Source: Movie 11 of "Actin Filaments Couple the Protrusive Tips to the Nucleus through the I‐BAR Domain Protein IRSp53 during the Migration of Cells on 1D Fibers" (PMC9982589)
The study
The authors knock out IRSp53, an I-BAR domain protein that links the plasma membrane to actin, in human U251 glioblastoma cells. They compare spreading, protrusion, force and migration on single suspended fibers (135 or 500 nm diameter) and on flat 2D surfaces, and test a theoretical model of 1D migration.

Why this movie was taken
It belongs to a set imaging actin at the leading edge of knockout cells expressing either GFP alone or GFP-IRSp53, on fibers or glass. The on-screen label reads 2D glass, U251 IRSp53-KO + GFP, so this is the knockout with GFP only, on flat glass. Halo-tagged actin, sparsely labelled with Halo-TMR, was imaged by lattice light-sheet microscopy. Colours are a heat map of actin fluorescence (dark to purple to white/yellow, presumably low to high); GFP does not appear to be shown. Single panel, 3D view in a gridded box. Printed clock 0:00:05 to 0:01:39 (h:min:s) in the usable frames; frame interval not stated, probably about 1 s. Scale bar 5 µm.

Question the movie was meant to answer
Does the actin signal near the cell edge move over time, and if so in which direction and how fast?

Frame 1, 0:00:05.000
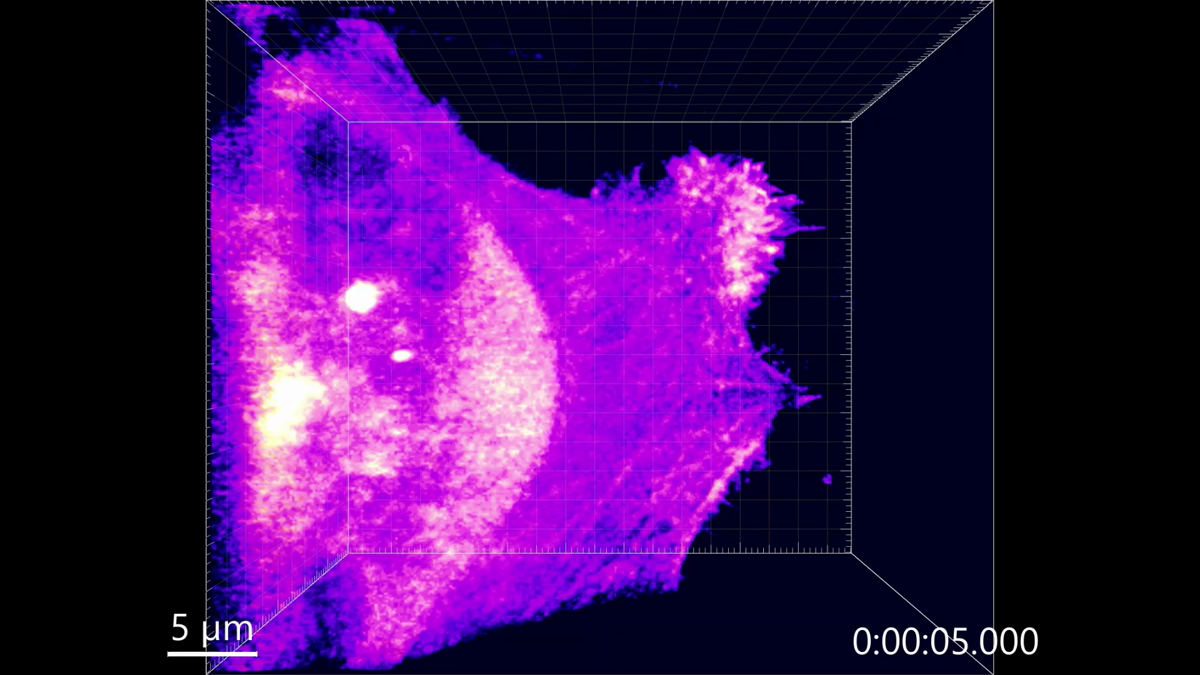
This U251 glioblastoma cell, spread on glass, pulls itself along using actin. In migrating cells generally, filaments polymerise against the membrane at the leading edge, Arp2/3 branches them into a lamellipodial mesh, and membrane resistance plus myosin II pulling drive that mesh rearward. Adhesions act as a clutch that turns part of this retrograde flow into traction and protrusion. IRSp53 normally helps couple curved membrane to this machinery, through Rac/Cdc42 and partners such as WAVE and VASP. This cell lacks it and carries only GFP, so the movie tests how edge actin moves without that link. Because Halo-actin is sparsely labelled, speckles can serve as markers riding in the network.

The knockout cell can still build a polarised actin edge. One corner carries an actin-rich cap, probably a lamellipodium, a few micrometres deep and bristling with short spikes and a few longer filopodium-like projections. A second, sparser pointed protrusion lies along the same front, and the edge between them curves inward. Straight bundles, probably contractile, run through the thin lamella and along one flank, suggesting tension between anchored corners. The strong signal in the cell body probably reflects its thickness and unpolymerised actin. A single frame cannot reveal flow.

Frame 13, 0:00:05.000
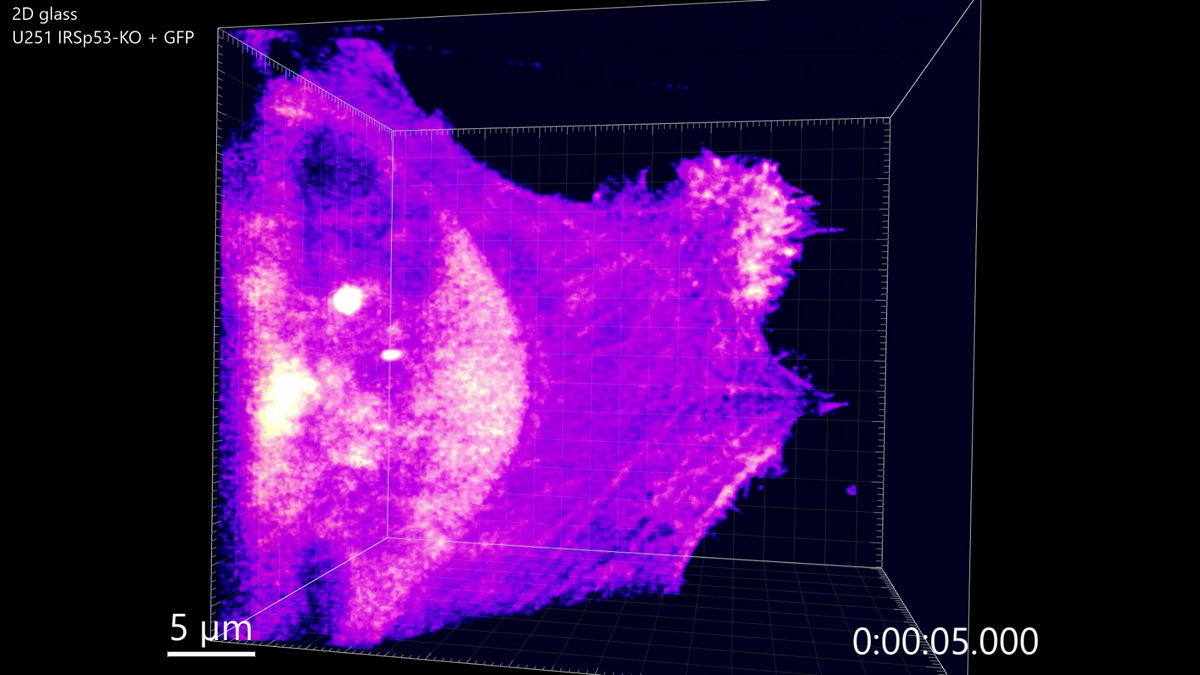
The cell has not had time to change: the clock stays at 5 s while the viewpoint turns, so the apparent shifts say nothing about flow, protrusion or retraction. The cap's spikes, the pointed protrusion and the flank bundle keep the same arrangement throughout.

The turn does reveal the cell's architecture. The actin-rich cell body and its two compact bright spots slide backward relative to the leading edge, as expected if they stand at a different height, presumably above the sheet touching the glass. That supports the earlier guess that thickness contributes to the strong signal in the body. The lamella, cap and pointed tip shift together as one low, nearly flat layer. In spreading cells generally, such thin sheets are where edge assembly and adhesion to the substrate occur, so this is the region where later frames can test for retrograde flow. The spots could be dorsal actin structures or internal aggregates of labelled protein.

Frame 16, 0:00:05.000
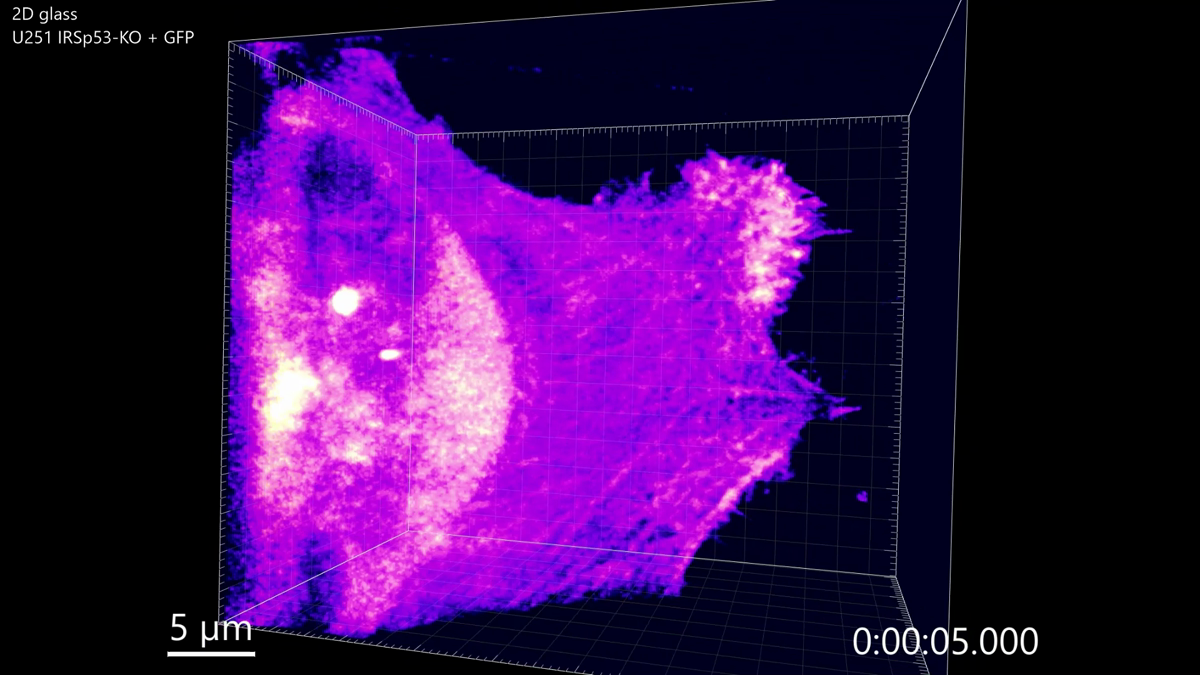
The cell is still at 5 s, so actin has had no time to flow and the edge no time to advance or retract. The cap, its spikes, the pointed protrusion and the flank bundle keep their arrangement as the view turns a little further.

The turn refines the cell's layout. The smooth, curved front of the actin-rich body slips back over the lamella, while the two compact spots hardly shift. The front and the spots therefore probably sit at different heights, rather than forming one layer as the last note implied. The curved front is probably the shoulder where the thick body slopes down to the thin sheet, although its sharp rim could partly be the cut face of the imaged volume. Its strong signal thus need not mean dense filaments. An actin-poor oval behind it may be an organelle, possibly part of the nucleus, but no marker confirms this.

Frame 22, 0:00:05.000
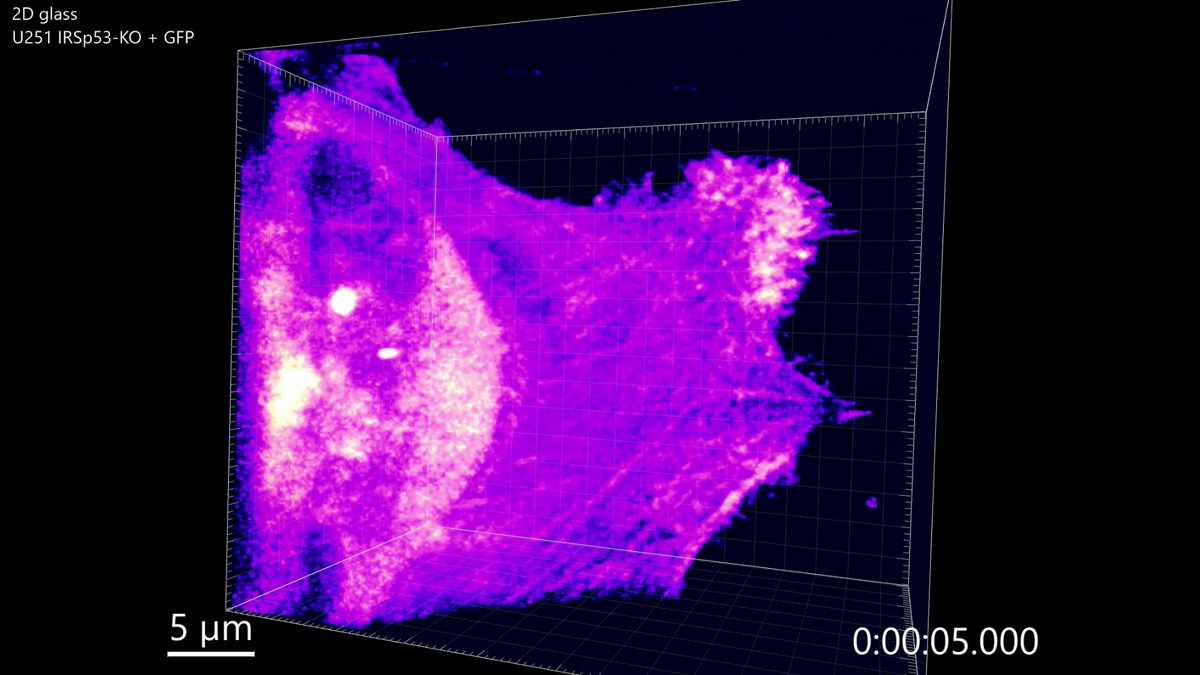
The cell is still at 5 s, so nothing can be said yet about actin flow or edge movement. The cap, pointed protrusion and flank bundle keep their arrangement as the view turns slightly.

The turn again separates the layers of the cell. The rounded front of the actin-rich body slips back and uncovers a little more of the lamella at its foot, while faint lamellar streaks beside it barely shift. The body front therefore probably stands well above the thin sheet, which seems to continue beneath it. The two compact spots shift about as little as those streaks, so they may lie lower in the cell than the front, which weakens my earlier suggestion of dorsal actin structures. Internal aggregates or a more basal actin structure now seem at least as likely, although perspective makes their height uncertain.

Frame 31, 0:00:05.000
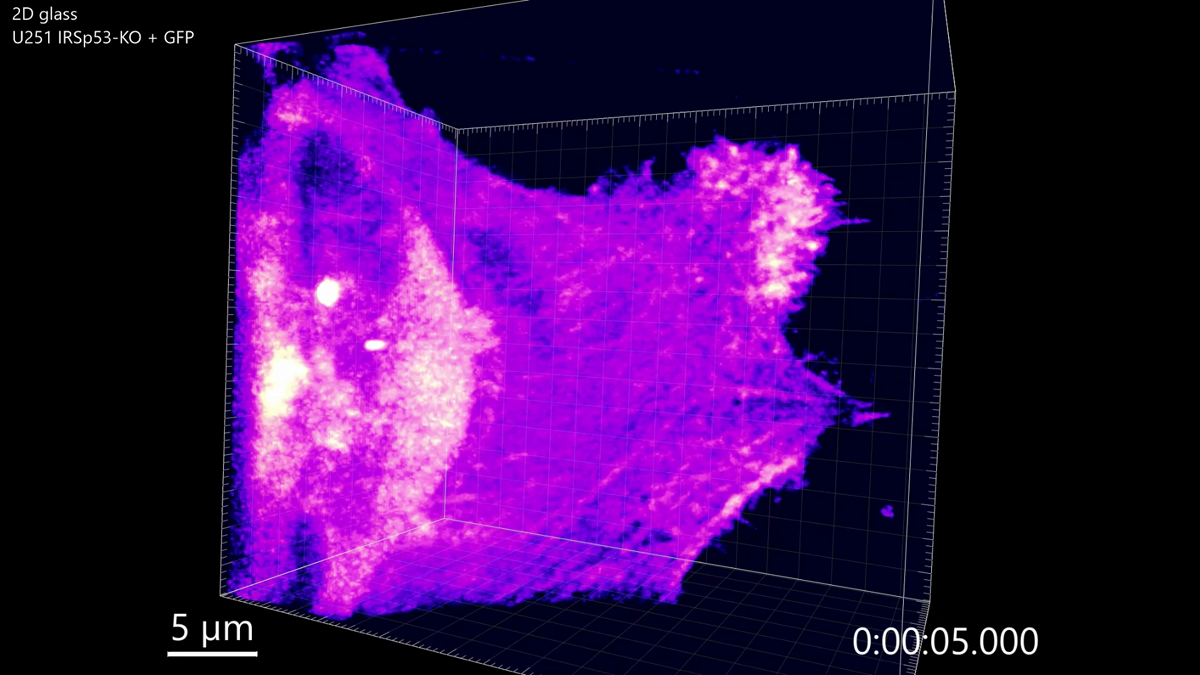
The cell is still at 5 s, so there is no flow, protrusion or retraction to report; the cap, its spikes and the flank bundle are unchanged apart from the turning, slightly enlarging view.

The thick body's front slips back further and exposes a small actin-rich patch at its foot. This patch was probably hidden behind the front rather than newly assembled, and could be the lower slope of the body or a local actin structure in the lamella. The two compact spots again shift less than the front, consistent with their lying lower in the cell.

The cell's two front projections also differ in architecture. Spikes emerge from dense actin in the cap, whereas a few bundles converge on the pointed protrusion with actin-poor gaps between them. The cap is therefore probably the more active assembly site, and the point possibly a tensed anchorage or a remnant of earlier protrusion. Only a running clock can test this.

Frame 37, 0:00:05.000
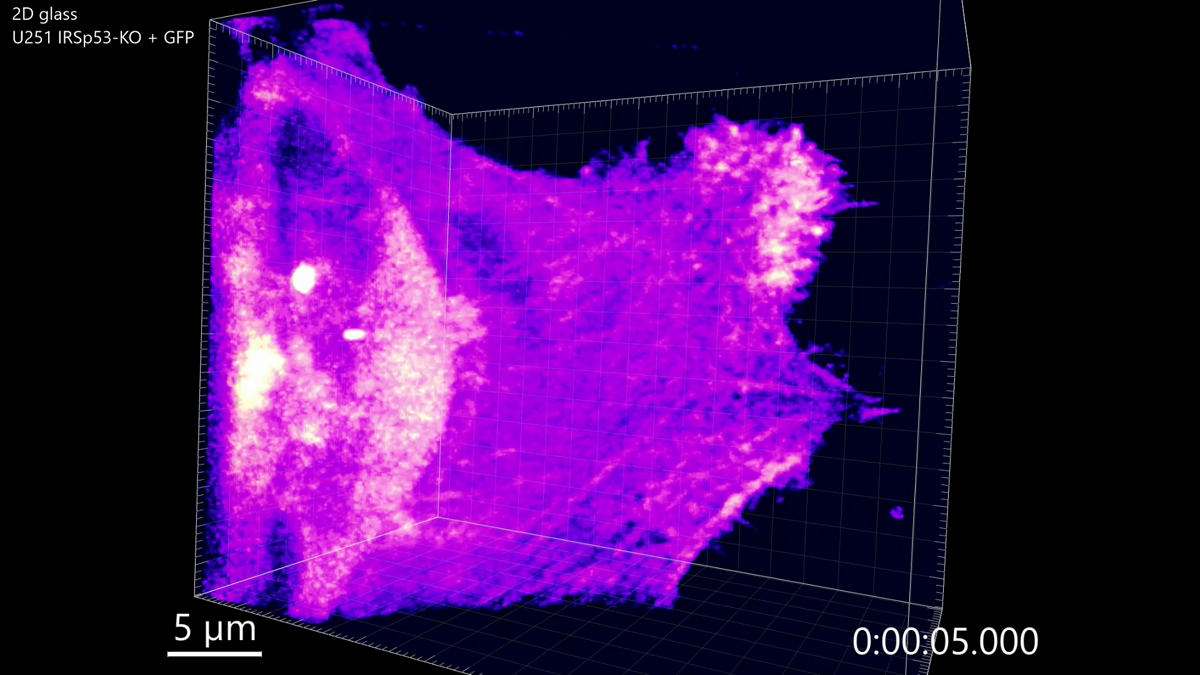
The knockout cell is still at 5 s, so its actin has had no time to flow and its edge no time to advance or retract. The cap, pointed protrusion and flank bundle are unchanged apart from the turning, enlarging view.

The turn does help place the actin-rich patch at the foot of the cell body. The patch keeps its position beside the neighbouring actin-poor area of the lamella while the body's front slips back, exposing more of the patch and of a smaller, fainter one next to it. Both therefore probably lie close to the level of the thin sheet, which favours a local actin structure in the lamella over the lower slope of the body, the other option in my last note. They could be clusters of filaments or cortical folds where the sheet joins the body, but actin label alone cannot separate these. Their apparent growth is uncovering, not assembly.

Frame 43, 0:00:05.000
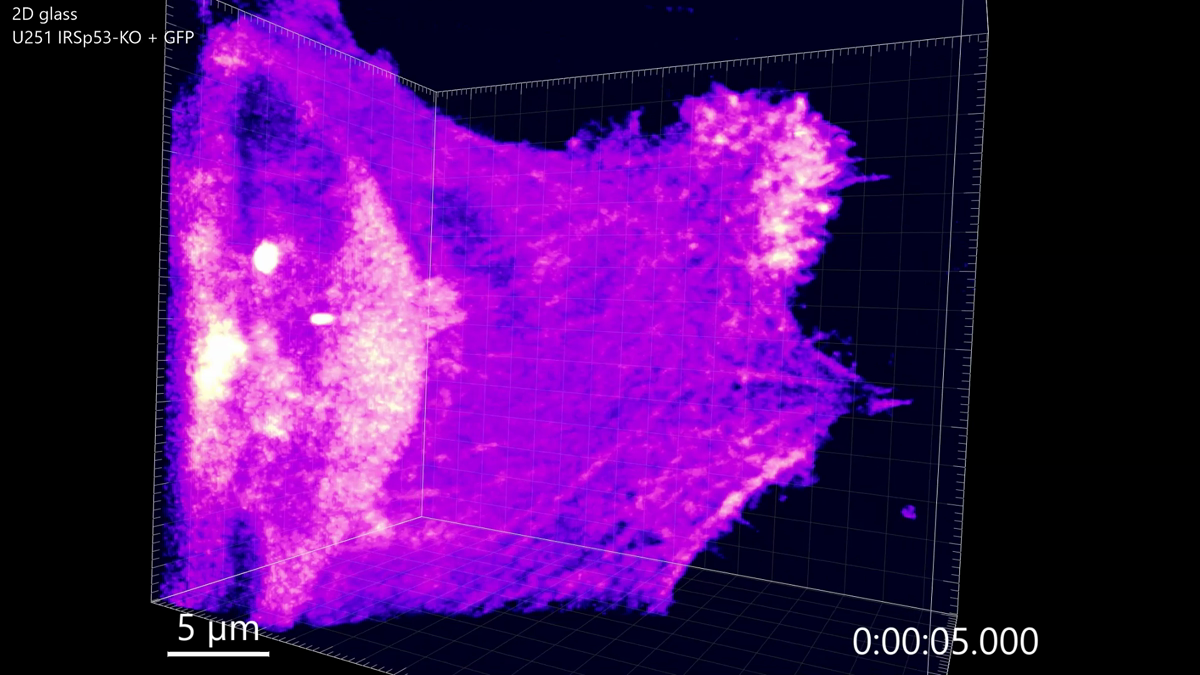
The knockout cell is still at 5 s, so its actin network has had no time to flow and its edge no time to advance. The cap and its spikes, the pointed protrusion and the flank bundle keep their arrangement while the view mainly enlarges. The body's front uncovers little more of the actin-rich patch at its foot, so nothing new can be said about the patch's height or nature.

The cell's starting state is now well defined: an actin-dense cap a few micrometres deep, backed by a sparser lamella. In other migrating cells, lamellipodial actin often flows rearward at roughly one to several micrometres per minute. At such rates, the remaining 94 s or so of clock time would carry actin features a micrometre or more through the cap. Whether this cell's actin does so without IRSp53 remains untested.

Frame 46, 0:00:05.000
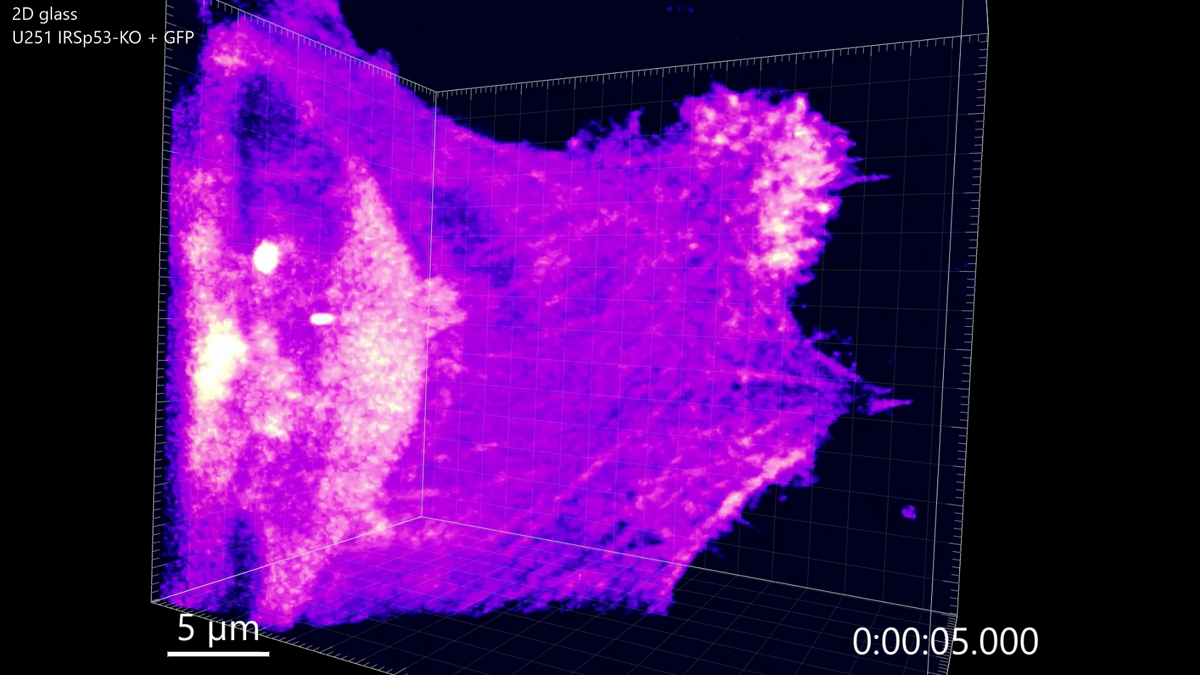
The knockout cell is still at 5 s and nothing in it has changed. The cap and its spikes, the pointed protrusion, the flank bundle and the patches at the foot of the body all keep their arrangement. One still moment does not guarantee a fixed view once the clock runs, so displacement of actin or of the edge should then be read against slow, low structures such as the lamella and flank bundle, not against the picture frame.

One earlier expectation needs tempering: labelled actin looks nearly continuous through the lamella rather than forming well-separated speckles, so single markers may be hard to follow there. The discrete actin-rich clumps in the cap are better candidates. If they are part of the filament network, they should move with it, although local assembly and disassembly could also shift where they appear.

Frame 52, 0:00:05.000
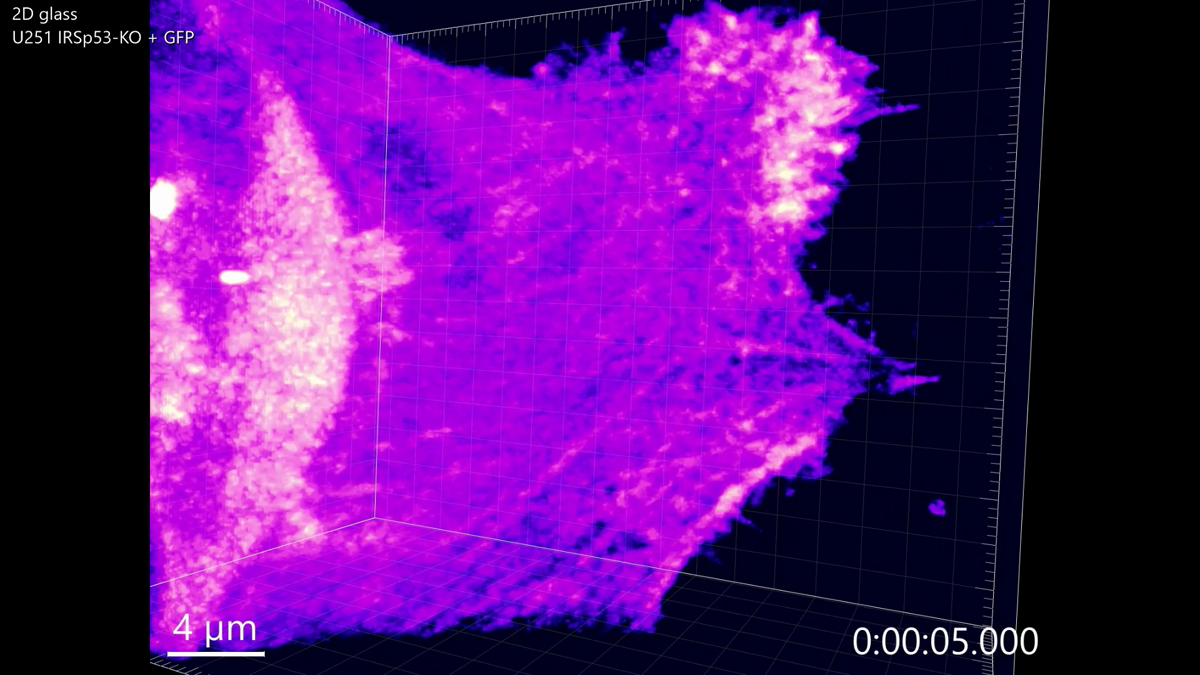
The knockout cell is still at 5 s, so its actin has not flowed and its edge has not moved. The view closes in on the front, and the cap, its spikes, the pointed protrusion and the flank bundle keep their arrangement.

The closer view shows how the cap is built. Dense clumps and short ribs, many running roughly toward the edge, give way over a short distance to the sparser lamella, while the inward-curving edge beside the cap has no comparable dense band. In other migrating cells, such a drop marks where lamellipodial mesh is dismantled, partly by cofilin, and myosin-rich lamella begins; that is probable here, but neither protein is labelled. The ribs could be bundles rooted in the mesh, or small ruffles. The spikes and the longer projection show that this cell can have finger-like extensions without IRSp53, although some may be retraction fibres rather than growing filopodia.

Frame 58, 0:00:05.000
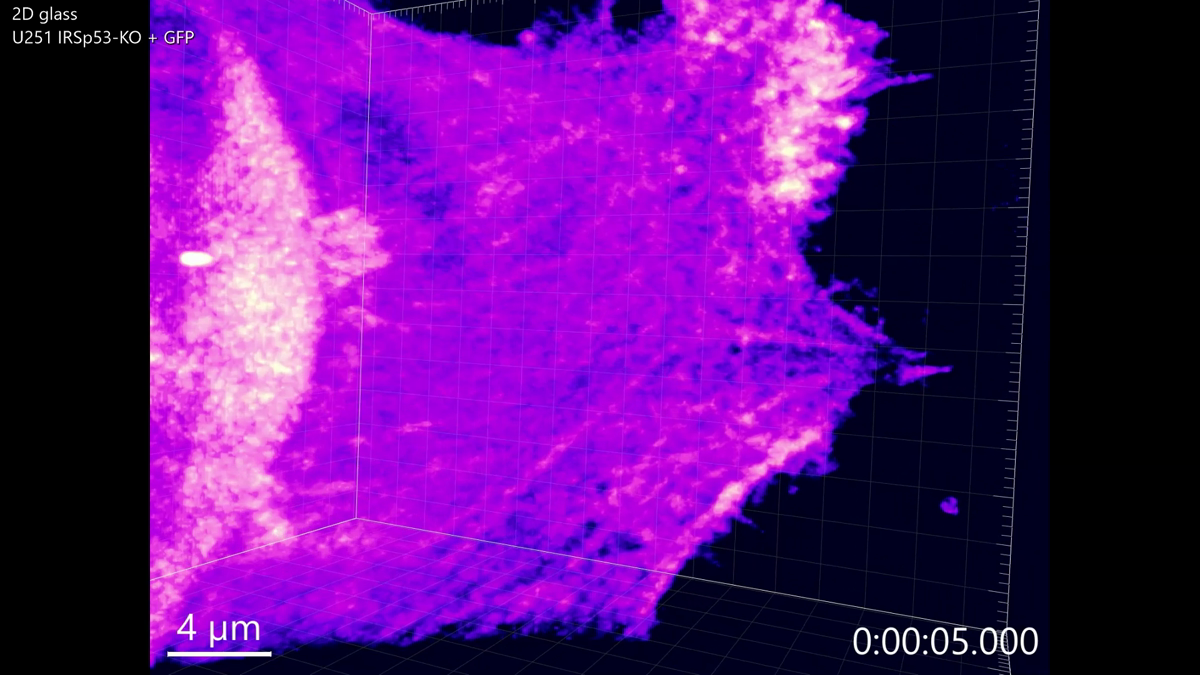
The knockout cell is still at 5 s: its actin has not flowed and its edge has not moved. The cap, its spikes and the pointed protrusion keep their arrangement as the view closes in.

The enlargement shows more of how the pointed protrusion is built. A small actin-rich wedge at its tip is nearly cut off from the bundles behind it by a gap with little actin signal, and small actin fragments lie just outside the neighbouring inward-curving edge. In other cells, edges that have pulled back leave such pieces on the glass as retraction fibres or adhesive remnants. This arrangement therefore leans toward a tensed anchorage or remnant rather than a growing tip, although sparse labelling or a thin connection below the display threshold could also produce the gaps. If the guess is right, the wedge should stay in place once the clock runs, while actin clumps in the cap move.

